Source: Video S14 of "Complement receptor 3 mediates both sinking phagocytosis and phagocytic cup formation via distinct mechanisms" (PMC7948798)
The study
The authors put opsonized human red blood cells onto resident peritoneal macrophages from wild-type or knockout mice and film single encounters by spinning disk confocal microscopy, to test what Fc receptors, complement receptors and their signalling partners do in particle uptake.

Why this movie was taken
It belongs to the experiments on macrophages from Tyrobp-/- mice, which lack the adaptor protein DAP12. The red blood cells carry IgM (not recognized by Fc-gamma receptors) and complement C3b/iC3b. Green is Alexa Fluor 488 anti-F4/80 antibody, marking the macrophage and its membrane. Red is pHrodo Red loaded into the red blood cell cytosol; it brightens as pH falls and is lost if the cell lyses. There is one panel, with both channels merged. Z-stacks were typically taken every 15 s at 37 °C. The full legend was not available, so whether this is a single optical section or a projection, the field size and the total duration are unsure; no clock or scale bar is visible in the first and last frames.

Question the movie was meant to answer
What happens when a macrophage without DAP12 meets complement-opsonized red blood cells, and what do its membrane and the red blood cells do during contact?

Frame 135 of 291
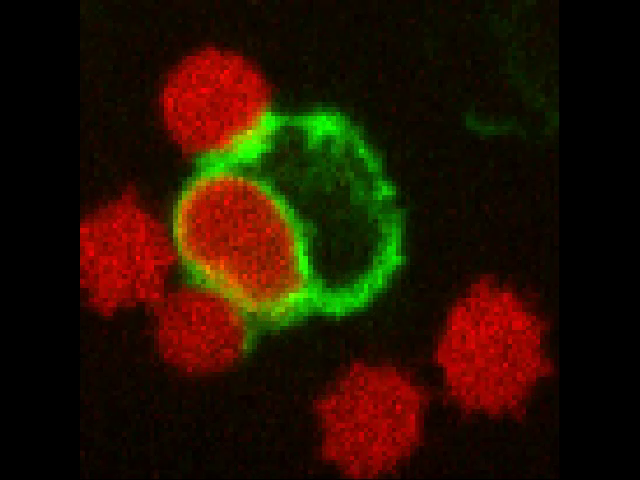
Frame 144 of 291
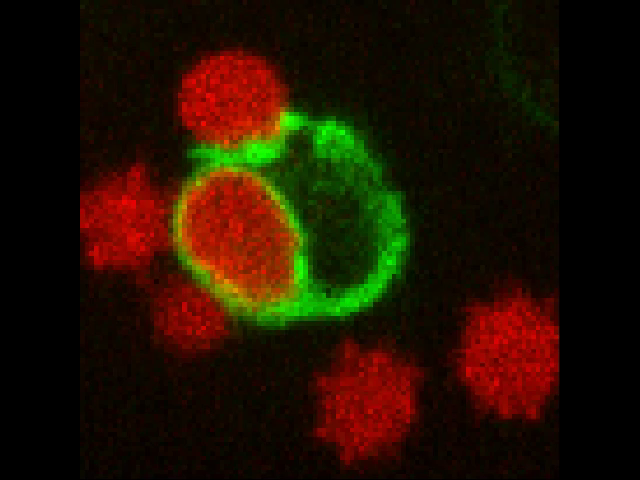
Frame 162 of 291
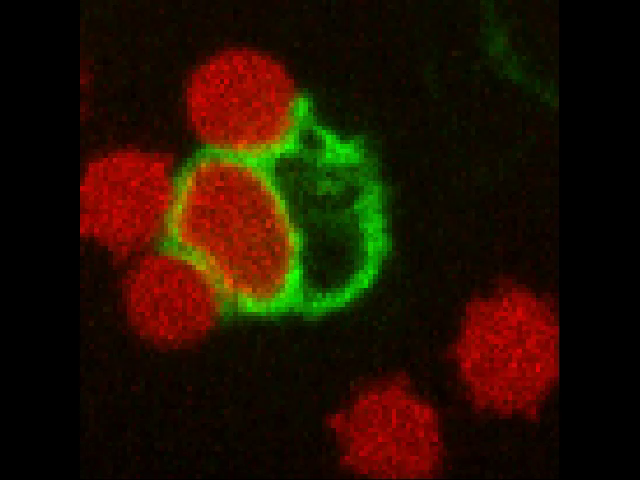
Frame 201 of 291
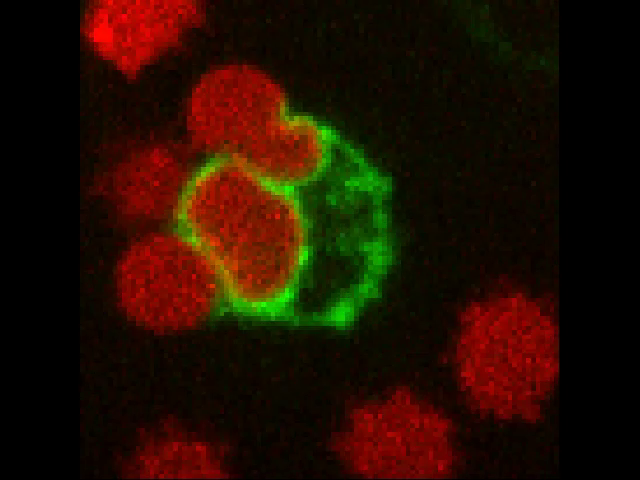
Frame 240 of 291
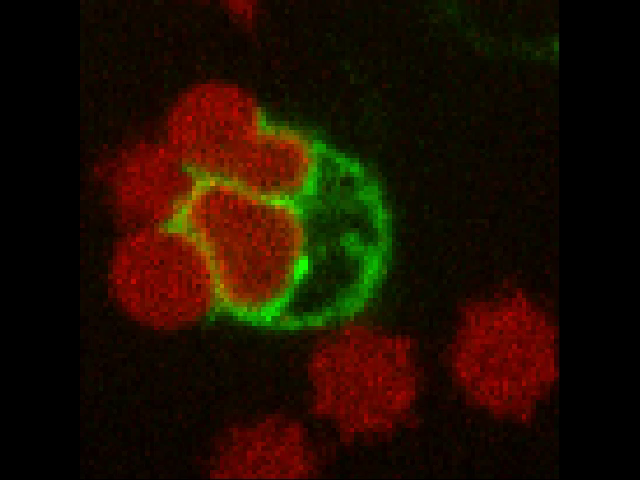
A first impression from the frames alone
A climbing lip gives way to sinking in the same macrophage and on the same prey. Seen: a thin F4/80-labelled lip climbs the second prey's flank up to 183-191, then is short and sits in a notch by 199-201 while the prey bulges inward as an hourglass. The first prey had been wrapped by a lip until surrounded. Established: sinking of complement-coated cells is reported to increase without DAP12 or Syk (PMC8191298, as cited in the notes). Inference: wrapping and sinking may be alternative outcomes of one contact, with lip membrane or actin effort redirected to the cup base when the lip cannot advance. Crowding by the first phagosome or a spent membrane reserve could tip the balance.

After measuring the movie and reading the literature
A membrane lip folds over the second prey
In one macrophage, a thin lip of membrane that climbs a complement-coated red blood cell does not simply withdraw before the prey sinks: in this optical section it bends over and becomes the roof of the pocket that holds the inner half of an hourglass-shaped prey, whereas in a second macrophage the same measurement shows the pocket deepening by added contact.

Against the claim first: lip folding at constant length was measured in one contact and did not repeat in the one other that could be measured. In S13's second prey, same genotype, a lip also precedes the hourglass, but the covered contour rises without plateau from 6.3 to about 13 µm while the lobe deepens. The tests needed for cause, a 3D rim, actin or myosin, and membrane tension, cannot be run on these files.

A macrophage lacking DAP12 has swallowed one complement-coated red cell and meets a second. The first reader saw a lip climb the second prey, shorten and give way to sinking, and suggested that effort is redirected to the cup base.

The climb and the hourglass are real. In sections 15 s apart, the labelled contour from lip tip round the prey to a fixed landmark grows from about 5.0 to 9.3 µm between frames 171 and 186, then stays at 8.6-9.7 µm to frame 240 at three thresholds. Meanwhile the lip swings from upright to 138 degrees by frame 201 and 147-168 later, and its tip drops 1.6 µm. The green channel shows one unbroken line bending over: the lip becomes the pocket's roof. The prey already bulges at its base while the lip is longest. So the short lip at frames 199-201 is mainly a folded lip. A dip of 0.7-0.9 µm at frames 195-198, and later area gain of the inner lobe, allow some retraction and some true entry. Balanced loss and gain cannot be excluded, because membrane points are not followed, and the rim outside the section is unseen.

Prey order does not predict mode in these two cells. S14's first prey is pinched while being wrapped, and the authors use it as their example of combined sinking and enfolding. S13's first prey is wrapped and then becomes an hourglass. S13's second is later covered by a renewed lip. S8 and S12 show hourglasses without an obvious tall lip.

The paper already covers most of this: an upright protrusion that rolls over the prey, mixed modes in this very video, protrusions at the mouth of sunken cells, retracting ruffles and hourglass squeezing. Dumbbell constriction by the cup rim is known for IgG beads. What remains is one instance of a rolling lip that stops part way and roofs an hourglass. Verdict: observation partly confirmed; redirection and alternative outcomes not supported.

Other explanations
1. Lip partly retracts and sinking takes over (first reader, without the redirection clause). FOR: tip moves cellward, 0.7-0.9 µm dip at t65-66, the paper says extended ruffles can retract and reappear, and S13's contour grows mainly by pocket deepening. AGAINST in S14: contour recovers and the lip persists as a roof. 0.25 here; the better reading for S13's second prey.
2. Lip only left the section. AGAINST: it stays attached with a traceable tip to t80. 0.05 as full account; unseen rim elsewhere remains likely.
3. Prey rolled or was pushed by neighbours and dragged the lip. FOR: other red cells touch it. AGAINST: the lip rises against a round prey first. Not measured separately. 0.1.
4. Crowding or spent membrane reserve makes later prey sink. FOR: the first phagosome lies directly below. AGAINST: S13's first prey, no phagosome seen, is wrapped and then an hourglass; S13's second prey, beside a large first one, gains contact to 13 µm and later a renewed lip covers its outer lobe. Two cells cannot test order. 0.1, as a contributing cause, not exclusive of the others.
5. Bleaching or display. Thresholds scaled to each frame at three levels give the same curve. 0.02.

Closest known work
PMC7948798 (source, opened) is the nearest: the same movie; upright lip rolling over (Fig. 3), mixed sinking and protrusion (Fig. 8A), hourglass and ruffle retraction. Left as new: in one contact, a rolled lip stopping part way and forming the roof of an hourglass pocket at nearly constant covered length.
PMC8585483 (opened, passages): IgG-coated soft beads are constricted by an actin ring into dumbbells; cites the source's complement-mediated constriction as a general feature. Same: rim pinching a soft target. Differs: receptor, bead, actin imaged.
PMC8191298 (opened): commentary on the source; interplay of modes and hourglass squeezing, no within-contact sequence.
PMC13061334 and PMC12716991: abstracts only.

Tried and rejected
Skeleton length from tip to first fork: fork jumps from flank to pocket floor at t60-61. Watershed lobe split: wrong in many middle frames. Automatic mouth, neck and pocket area: misplaced; its landmark also changes at t70, so a check repeated with fixed landmarks. S13 repeat: came out against generality. Could not be run: 3D rim, actin or myosin, tension, and first-versus-later prey statistics.

